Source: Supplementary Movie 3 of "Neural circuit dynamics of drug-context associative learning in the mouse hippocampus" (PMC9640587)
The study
The authors image calcium activity in hippocampal CA1 neurons of freely moving mice over many days of a conditioned place preference task, in which one of two connected compartments is paired with a drug, a natural reward or a control treatment.

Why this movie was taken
It belongs to the description of how single cells are followed from day to day. The mice are Ai94;Camk2a-tTA;Camk2a-Cre, so CA1 pyramidal neurons express the calcium sensor GCaMP6s (greyscale, brighter when calcium rises). A head-mounted one-photon miniscope views CA1 through a GRIN lens. Sessions were aligned by rigid x-y shifts. Single panel; printed labels name the session, including "Pre-baseline" (day 1) and "Test 2" (six days after conditioning ended). The white circle marks the position of one neuron chosen by the authors. Original acquisition was about 30 frames per second; the movie's playback rate, any frame skipping, its scale and this mouse's treatment group are not stated.

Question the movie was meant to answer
What is seen at the circled position in each of the recording sessions?

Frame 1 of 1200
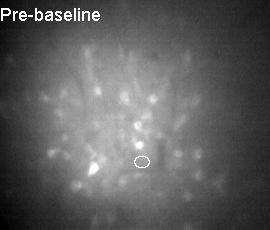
CA1 pyramidal neurons form a thin, densely packed sheet of cell bodies in the hippocampus, and in a freely moving mouse each tends to fire in brief bursts, many of them only in particular places or contexts. Spikes open voltage-gated calcium channels, calcium binds the calmodulin part of GCaMP6s, and the soma brightens for a second or more, so the sensor reports bursts as slow flashes. Drug-context learning is thought to change which cells take part in representing each compartment; following that requires finding the same neuron again over days, which the circled position is meant to test.

In this pre-conditioning session, activity looks sparse. A few dozen somata stand out against a diffuse glow, probably from neuropil and out-of-focus cells, while many labelled neighbours presumably stay too dim to resolve. One bright soma near the circle has a ring-like outline with a darker centre, as expected if GCaMP is kept out of the nucleus. The dark strip beside the circle is probably a blood vessel absorbing light. Inside the circle, tissue is no brighter than its surroundings: the neuron there may be silent, weakly labelled or out of focus. A single frame also cannot separate cells firing now from cells with high resting fluorescence.

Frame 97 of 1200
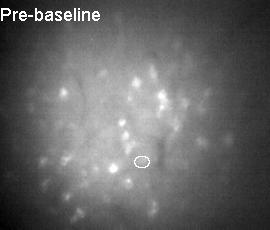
The circled neuron fired a calcium transient and was nearly back at rest by frame 97. A faint, centred brightening appeared around frame 20. At frame 39 a source on the vessel side of the outline lit up and stayed bright until about 57, while the half of the circle away from the vessel stayed dim; only at 59–63 did that half rise steeply and fill the circle. Two overlapping sources explain these steps best: a neighbour pressed against the circled cell fired first, then the circled cell. A dendrite of the same cell loading calcium early could look similar. The glow halved by about 81 and only a trace remained at 97. The cell is therefore labelled and near focus, so it was most likely just quiet in the first frame. A burst of spikes probably drove the rise, and the fall would follow as pumps clear calcium and GCaMP6s slowly releases it.

The sheet around it also changed its active members: the brightest soma of the first frame faded, and others lit up at new sites. The vessel beside the circle stayed put, so tissue movement does not explain this, and many of the first bright cells were active rather than simply bright at rest. Place-related firing could cause such turnover, but the mouse's position is not shown.

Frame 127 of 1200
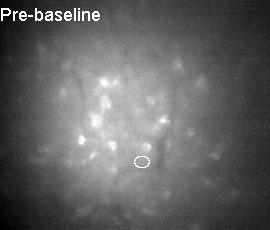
A cluster of CA1 neurons to one side of the circled cell fired almost together, while the circled cell itself stayed at rest. Two of these neurons were faint at frame 117; by frame 122 they and thin processes beside them had brightened, and by frame 127 at least five somata were bright. The processes are probably dendrites, which in other work often show calcium rising faster than the soma because they hold less volume per membrane area. Shared input during a brief population event, such as a ripple, or overlapping place fields could produce this synchrony; a two-photon study found no anatomical clustering of CA1 place cells with similar fields (PMC12933062), so the grouping may be chance.

Meanwhile the group active at frame 97 dimmed gradually, as expected from slow GCaMP6s decay. A separate neuron beside the circle, toward the vessel, fired by frame 112, peaked near 117 and was fading by 127, without filling the circle. This neighbour had been silent during the circled cell's earlier transient, so it was not the source of that off-centre glow.

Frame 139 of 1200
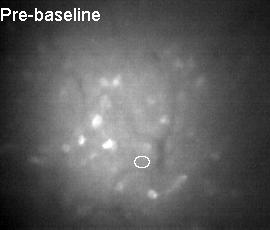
The synchronous group is passing its activity to new members rather than shutting off together. One soma of the upper pair dimmed while its partner brightened, and the large soma below them faded. A quiet neuron touching another active cell fired from frame 129, and by 131 the two had fused into one bright patch. Such staggered onsets fit a sequence of cells with offset firing better than one shared burst, though slow GCaMP6s decay also makes the tails overlap.

Beyond the vessel, a long thin process lit up, its far end visible at frame 131 and most of its length by 133. A soma near its other end followed at 135 and was bright by 137. This could be a dendrite whose calcium rose ahead of its own soma, perhaps from local dendritic input, but it may belong to a different cell.

The circled neuron stayed at rest and its close neighbour kept fading, so that neighbour's transient still reads as separate.

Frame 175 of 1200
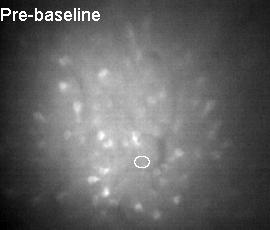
CA1 has handed its activity from one set of neurons to another. The earlier group dims gradually, and by frame 157 few cells are strongly bright. A new wave then builds: several somata are bright by 163, others join by 169, and by 175 active cells are scattered across most of the sheet. Onsets take only a few frames while decays take far longer, as expected when bursts load calcium quickly and GCaMP6s releases it slowly. The stepwise recruitment again argues against one shared burst. A change in the mouse's position or behaviour could drive it, but neither is shown.

Most new cells were quiet before, including one just beside the earlier upper pair. In the fused patch, however, one site faded and brightened again by 175, so a neuron there probably fired a second burst.

The long process and the soma near its end faded over a similar period, which is compatible with one cell but does not prove it. The circled neuron stayed at rest despite active neighbours, so its firing appears selective.

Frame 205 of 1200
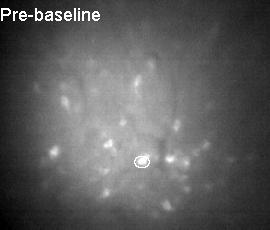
The circled neuron fired a second calcium transient in this session, so its first was not a one-off. It was still at background at frame 197, rising at 199 and near its peak by 203, a steep rise that fits a burst of spikes quickly loading the soma with calcium. Its glow again extends past the outline on the vessel side, but this time both halves of the circle rose in the same few frames, whereas in the first transient the vessel side led by about 20 frames. The circled soma itself therefore fired here; the overlapping source may have joined it, or some of the spill may be the cell's own soma or proximal dendrite.

The neuron joined late in a staggered wave. A group across the vessel lit up by frame 180, and one of its members brightened again at 195, probably with another burst. Two distant somata appeared at about 200, alongside the circled cell, while most of the set active at 175 faded. Such partial co-firing fits shared input or overlapping place fields, but the cell could also have fired independently, and two transients cannot show whether it prefers a place.

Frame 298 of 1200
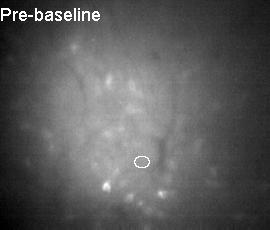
The circled neuron ended its second transient and has stayed quiet since. It had lost about half its brightness by frame 227, was a faint trace at 236, lingered weakly until about 265 and was at background from about 270 through 298. That fall, much slower than its steep rise, fits calcium clearance plus slow GCaMP6s unbinding with little or no further spiking. A small neighbour beside the vessel fired at 213 while the circled cell dimmed, so the two behave as separate sources. In this transient the off-centre spillover faded along with the circled soma, so here it probably belonged largely to that cell. A different close neighbour, on another side, was active by 251 with no more than this faint trace in the circle.

Around it, the active set kept turning over: new somata appeared at 236, 251 and 267, including a pair just across the vessel. Recruitment then slackened, and by 298 only a few cells were strongly bright. One of them, lit since 267, had brightened again after 283, probably from another burst, and another was newly active. The lull may reflect a change in behaviour or brain state, neither of which is shown.

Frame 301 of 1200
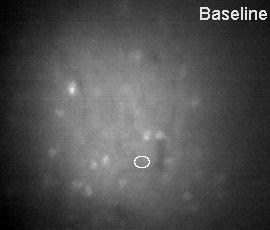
CA1 is now seen in a different session, Baseline, so the new activity pattern is a jump between recordings rather than a response unfolding in the tissue. The vessel beside the circle lies almost where it did, which supports the outline returning to the same tissue, though rigid alignment cannot correct for depth or local distortion. The circled neuron is at background in these first frames. Having been silent for long stretches of Pre-baseline, it is probably just quiet, but only a transient here would show that the cell is still there.

The strongly active neurons are mostly at other sites, including a pair near the end of the vessel. With turnover this fast within a session, that says nothing yet about lasting reorganisation. The dimmer background could mean less neuropil activity, or different illumination or focus.

Just before Pre-baseline ended, a short process or small cell beside the brightest soma lit up abruptly at frame 299, probably a dendritic calcium rise or a neighbour's burst.

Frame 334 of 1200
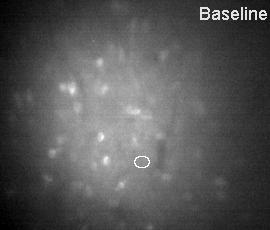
CA1 is recruiting a new wave of active neurons in Baseline, again in steps, so the rapid turnover seen in Pre-baseline is also present in this session. One soma beyond the vessel's end and another at its opposite end fired by frame 307, then dimmed over many frames. Others joined by 323, and by 329 a neighbour lit up against the persistently bright soma. That soma has stayed bright throughout, probably through repeated bursts, though high resting fluorescence could contribute.

The early soma beyond the vessel's end brightened again by 329, probably with another burst, as an adjoining source fired and merged with it. By 334 a short process extended from this patch. It may be a dendrite of either cell or part of a third, since one-photon imaging blurs overlapping sources.

The pair near the vessel faded while these cells rose, so a general brightening cannot explain the change. The circled neuron stayed at background, leaving its presence in this session still untested.

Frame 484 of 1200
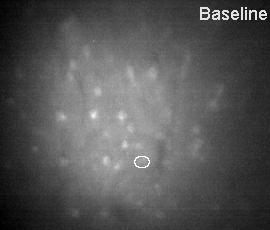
The circled neuron fired at least three times in Baseline, so an active, labelled cell is found again at this position. It jumped up within about two frames at 377, again and more strongly at 419, then climbed in steps from 449 to about 465; it faded after each and was close to background by 484. Both halves of the outline brightened together, and at 419 the nearest bright soma was already dimming, so scattered light from a neighbour explains this poorly. The strongest peaks are about half the height of those in Pre-baseline, as expected from fewer spikes, though a small change in focus would also lower them.

Around it, several CA1 neurons were active together. A soma beside it flared at 377 with its first transient, another joined by 421 with the second, and more by 459 with the third; one that had dimmed by 434 was bright again at 459, probably with a second burst. The circled cell thus shared several moments of activity with its neighbours, perhaps through common input. Most of the group had dimmed by 484, as three somata farther from the vessel stood out.

The persistently bright soma and its touching neighbour were lost by 384, so that brightness was mainly sustained activity. Beyond the vessel's end, the short process and one source had vanished by 359 while the other soma stayed bright, so the process more likely belonged to the vanished source or to a third cell.

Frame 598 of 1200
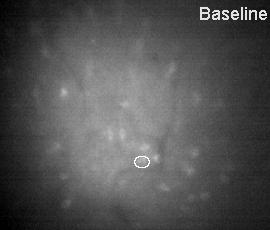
The circled neuron fired again in Baseline, more weakly than before. Its position was near background at frame 551, rose over 553–561, and had fallen by more than half at 581, about as fast as its earlier transients. The low peak, roughly a third of those in Pre-baseline, suggests a smaller calcium load. A faint glow then remained, and by 597 it was rising again. The small neighbour beside the vessel brightened at about the same time as the first rise, and another close soma lit up at 567–579 without lighting the circle. Because the circle's glow was centred on its own position rather than on either neighbour, scattered light alone is a poor explanation. Activity from a source beside the vessel, as in Pre-baseline, also supports the alignment.

Around it, the set bright at 484 dropped out by 541, its strongest soma among the last, and new cells took over. Two adjacent neurons alternated: one was bright at 541, its partner at 579, and both were moderately bright at 598, so even close neighbours fire independently.

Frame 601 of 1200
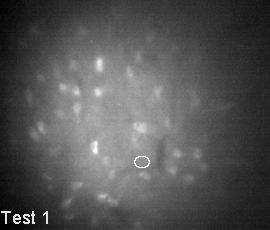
CA1 is now seen in Test 1, presumably the first test after conditioning, so the new pattern is again a jump between recordings. Many more somata stand out than at the end of Baseline, several strongly bright, and most are at different sites. This could be a busy moment for the network, but sharper focus or different illumination would also reveal more cells. With turnover this fast within each session, two opening frames cannot show that conditioning changed the ensemble. One bright soma lies close to one active at the end of Baseline and may be the same cell or a neighbour.

The vessel still runs beside the circle, supporting the alignment, but the circled neuron is at background. It has often been silent before, so its presence here awaits a transient.

Just before Baseline ended, the neighbour between circle and vessel brightened sharply at frame 599, and the circle rose modestly with it. The half of the circle farther from that neighbour rose at least as much as the nearer half, which argues against simple spill, so the two cells were probably starting to fire together when the recording was cut.

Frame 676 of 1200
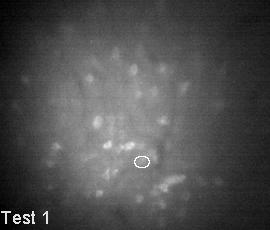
CA1 is turning over its active set in Test 1 as quickly as in earlier sessions. Most of the somata bright at frame 601 faded between 626 and 651, so they were mainly active neurons; sharper focus alone cannot explain how many stood out when Test 1 opened.

The replacements came in steps: a soma beside the circle and another across the vessel were bright by 626, a close cluster by 651, and two more somata by 663. Within the cluster, one neuron faded by 676 as an adjoining source lit up, so these cells fire with offsets although they touch. Across the vessel, an elongated structure appeared faintly at 651 and was brighter by 663; it could be an active dendrite or a row of blurred somata.

The circled neuron was at background until about frame 669 and is only starting to lighten by 676. The diffuse source between it and the vessel had glowed at nearly the same level since 649 without lighting the circle, so its scattered light does not explain the change; the circled cell itself is probably beginning to respond.

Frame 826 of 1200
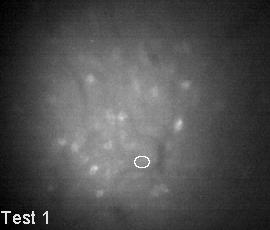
The circled neuron fired its first large transient of Test 1, so a labelled, active cell is clearly present here too. It rose in steps, from about 677 to 691, again at 701–705 and again at 711, and stayed near its peak from 713 to 727. This staircase is expected if successive bursts added calcium faster than GCaMP6s released it. It then fell by half by about 747 and was close to background from 776; a slight rise near 801–807 is too weak to interpret. The glow leaned slightly toward the vessel, as in Pre-baseline, but both halves of the outline rose together. The neighbour on that side, weakly lit at 676, had faded by 701, so its scattered light cannot explain the signal. The peak matches Pre-baseline and is about twice the tallest in Baseline. Overlapping neurons cannot be excluded, and one transient does not link the cell's firing to the drug context.

Several somata nearby and across the vessel were active alongside it, then dimmed by 751, leaving few bright cells. Two touching sources flared at 776 and faded by 801. A soma active at 726 fired again at 801, then dimmed as an adjoining source brightened, and by 826 scattered cells had rejoined.

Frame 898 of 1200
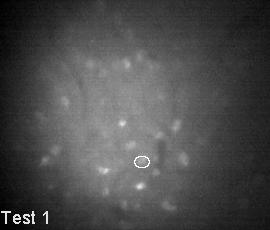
The circled neuron fired a second, weaker transient in Test 1, strengthening the case that an active cell persists at this position. It was at background through frame 865, rose over 869–875, peaked near 879 and then held a moderate glow through 898 rather than decaying fully, so it probably kept firing at a low rate. Scattered light explains this poorly: a close soma was already bright at 869 with the circle barely lifted, another, on the side away from it, was bright at 862 with the circle dark, and from 889 the nearest neighbours kept fading while the circle held steady. The small neighbour beside the vessel peaked at about the same time, 879–883, but as a separate spot, so the two cells probably co-fired.

CA1 meanwhile exchanged one active set for another. A broad group flared at 838 and mostly faded by 862, then recruitment shifted toward cells around the circle and vessel. One quiet neuron became very bright between 874 and 886. The circled cell thus joined a partly local wave, perhaps through shared input or overlapping place fields, though the mouse's position is unknown.

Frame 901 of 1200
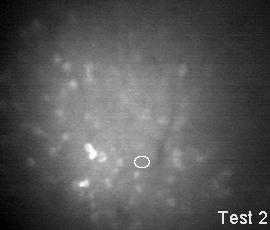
CA1 is now seen in Test 2, six days after conditioning ended, so the abrupt change is again a jump between recordings. Three or more neurons are strongly active on the side of the circle away from the vessel: two touching somata form one very bright patch, a ring-like soma sits against them, probably with GCaMP6s excluded from its nucleus, and another bright source lies farther off. Many weaker somata are scattered around them. The glow is also brighter, which could mean more neuropil activity or different illumination or focus. Given the turnover within each session, these two opening frames say nothing about lasting effects of conditioning.

The vessel still runs beside the circle, about as dark as before and displaced by only about a tenth of the circle's width, so this is very probably the same tissue, although rigid shifts cannot correct a change of depth or tilt. The circled neuron is at background, and its presence this late awaits a transient. When Test 1 ended at frame 899, its position still held a weak glow, so that transient's return to rest was not seen.

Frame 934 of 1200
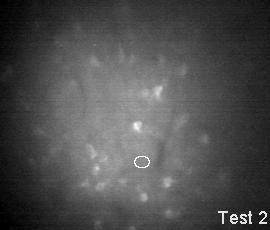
CA1 in Test 2 replaces its opening active set with a new one, so rapid turnover persists six days after conditioning. The two touching somata that were brightest at frame 901 dimmed steadily through 934 without brightening again, as expected from GCaMP6s decay after firing slackened. One of them now shows a ring-like outline, probably its nucleus free of sensor. The soma beside them faded by 912 but rose slightly at 923, perhaps from a small second burst.

After a lull around 917, recruitment was fast and nearly synchronous. A quiet neuron near the circle was faint at 923 and very bright by 929. A source near the vessel's far end rose over the same frames; its angular shape suggests a soma with a proximal dendrite, or overlapping cells. Other somata joined by 929 on both sides of the circle. Shared input could explain this wave.

The circled neuron stayed at background despite active cells around it, so its presence in Test 2 remains untested.

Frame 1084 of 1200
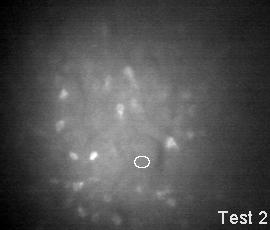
The circled neuron fired a clear calcium transient in Test 2, so an active, labelled cell is still found at this position six days after conditioning. A diffuse source on the vessel side lit up first, at frames 967–973, with the circle still nearly dark. The circle then rose in two steps, at 977–981 and 985–987, peaked near 991, fell by half by about 1015 and was at background from about 1045. As the circle rose the vessel-side glow did not grow in proportion, so the two are separate sources with their own timing, as at the start of the first Pre-baseline transient. Another close neighbour lit up at about 1001 and still glowed at 1034 with the circle already dim. The position has now been active in all four sessions shown, with peaks of similar height except in Baseline, where they were about half as tall. This supports one cell followed throughout, though an overlapping neighbour cannot be excluded and no place or drug preference follows from it.

Farther from the vessel, one very bright soma at 984 dimmed by 1009 as its adjoining partner brightened, another offset handover. By 1059 few cells were strongly bright, and by 1084 a new wave had recruited mostly different somata while the circled neuron stayed silent.

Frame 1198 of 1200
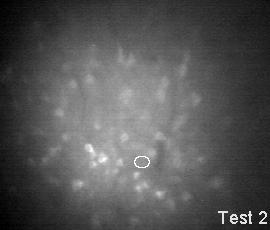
The circled neuron stays silent through the rest of Test 2, even as CA1 around it becomes very active, so its firing remains selective. The neighbour between it and the vessel fired at frame 1125, dimmed, fired again more strongly to a peak near 1183 and was fading at 1198, yet the circle stayed at background throughout. This again separates the two cells and argues that the earlier circle transients were not just that neighbour's scattered light.

The set active at 1084 gave way in steps: a soma at the vessel's end was brightest from about 1097 to 1115, a cell beside the circle lit up by 1117, and another close soma was bright at 1141 and 1160, when few others were. By 1179 a dense cluster away from the vessel had fired together. By 1198 some members had dimmed, one had brightened and adjoining cells had joined, so the group shares activity, probably through common input or overlapping place fields, but its members keep separate timing.

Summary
CA1 pyramidal neurons signal in brief bursts; spikes admit calcium, GCaMP6s brightens quickly and releases calcium slowly, so each burst appears as a steep flash with a long tail. In every session the active set turned over within tens of frames, usually in staggered waves, with most labelled cells quiet at any moment.

In Pre-baseline (frames 1–300), the circled neuron fired at about 59–63, after an overlapping source on the vessel side had lit at 39, and again at 199–203. In Baseline (301–600), it fired at 377, 419 and 449–465, more weakly at 553–561, and was rising again when the session was cut at 599. In Test 1 (601–900), it climbed in steps from 677 to a peak at 713–727 and fired more weakly at 869–879. In Test 2 (901–1200), it fired at 977–991, then stayed silent to the end while a nearby cluster became active.

The circled cell's glow halved in roughly 10–20 frames. In other mice, mean GCaMP6s half-decay times range from about 0.4 to 1.8 s (PMC4177405), so the movie probably runs near its acquisition rate and each excerpt may last only some ten seconds; the true timing is not stated. The mouse's position and treatment are also unknown, so no firing change can be tied to place or drug.

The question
A source inside the circle was active and then quiet in all four sessions. Peaks were similar in Pre-baseline, Test 1 and Test 2 and about half as tall in Baseline, but the Baseline onsets were just as abrupt. Returns to background, such as 275, 505, 776 and 1059, show transients rather than constant brightness. The vessel's stable position, a whole-field alignment best at zero shift, and glow centred near the same point support one neuron followed across days.

The movie therefore answers what is seen at the position clearly, but answers only partly whether it is the same cell. At least one overlapping source on the vessel side lit before the circled cell at 39–57 and 967–973, so the lean of the glow is not by itself a mark of identity. About 7% of similar outlines placed at random were also active in all four sessions. Blur, overlapping neighbours and uncorrected depth or tilt remain possible.

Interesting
Similar ensembles return across sessions. Activity patterns at frames 211 and 899, 899 and 1165, and 229 and 1189 match (correlations 0.58, 0.70 and 0.57), and the best match for every pair of sessions exceeds that expected when each site's activity is shifted in time independently. The circled neuron was active at both 211 and 899 but silent at 1165, so membership is only partly repeated. This could be a stable code for a location or behaviour; in other work, CA1 context representations persist despite cell-level drift (PMC9065029). Confidence is high for the recurrence, low for its meaning. The animal's position would test it.

Neighbouring neurons fire in local groups yet keep separate timing, as at frames 541–598 and 1179–1198. Across the field, however, moderately close sites were hardly more correlated than distant ones, and a two-photon study found no clustering of CA1 place cells with similar fields (PMC12933062), so the groups may be chance. Confidence is high for the offsets, low for true clustering; the very nearest pairs cannot be judged in these blurred images.

A long process beyond the vessel brightened at frames 131–133, before a soma near its end at 135–137. In Test 1 an elongated structure with the same far end lit up at 649–685 while that soma's position stayed nearly dark. This weakens the idea that the two are one cell, although local dendritic input could light a dendrite without its soma. Confidence is low; sparse labelling with fast two-photon imaging could decide.

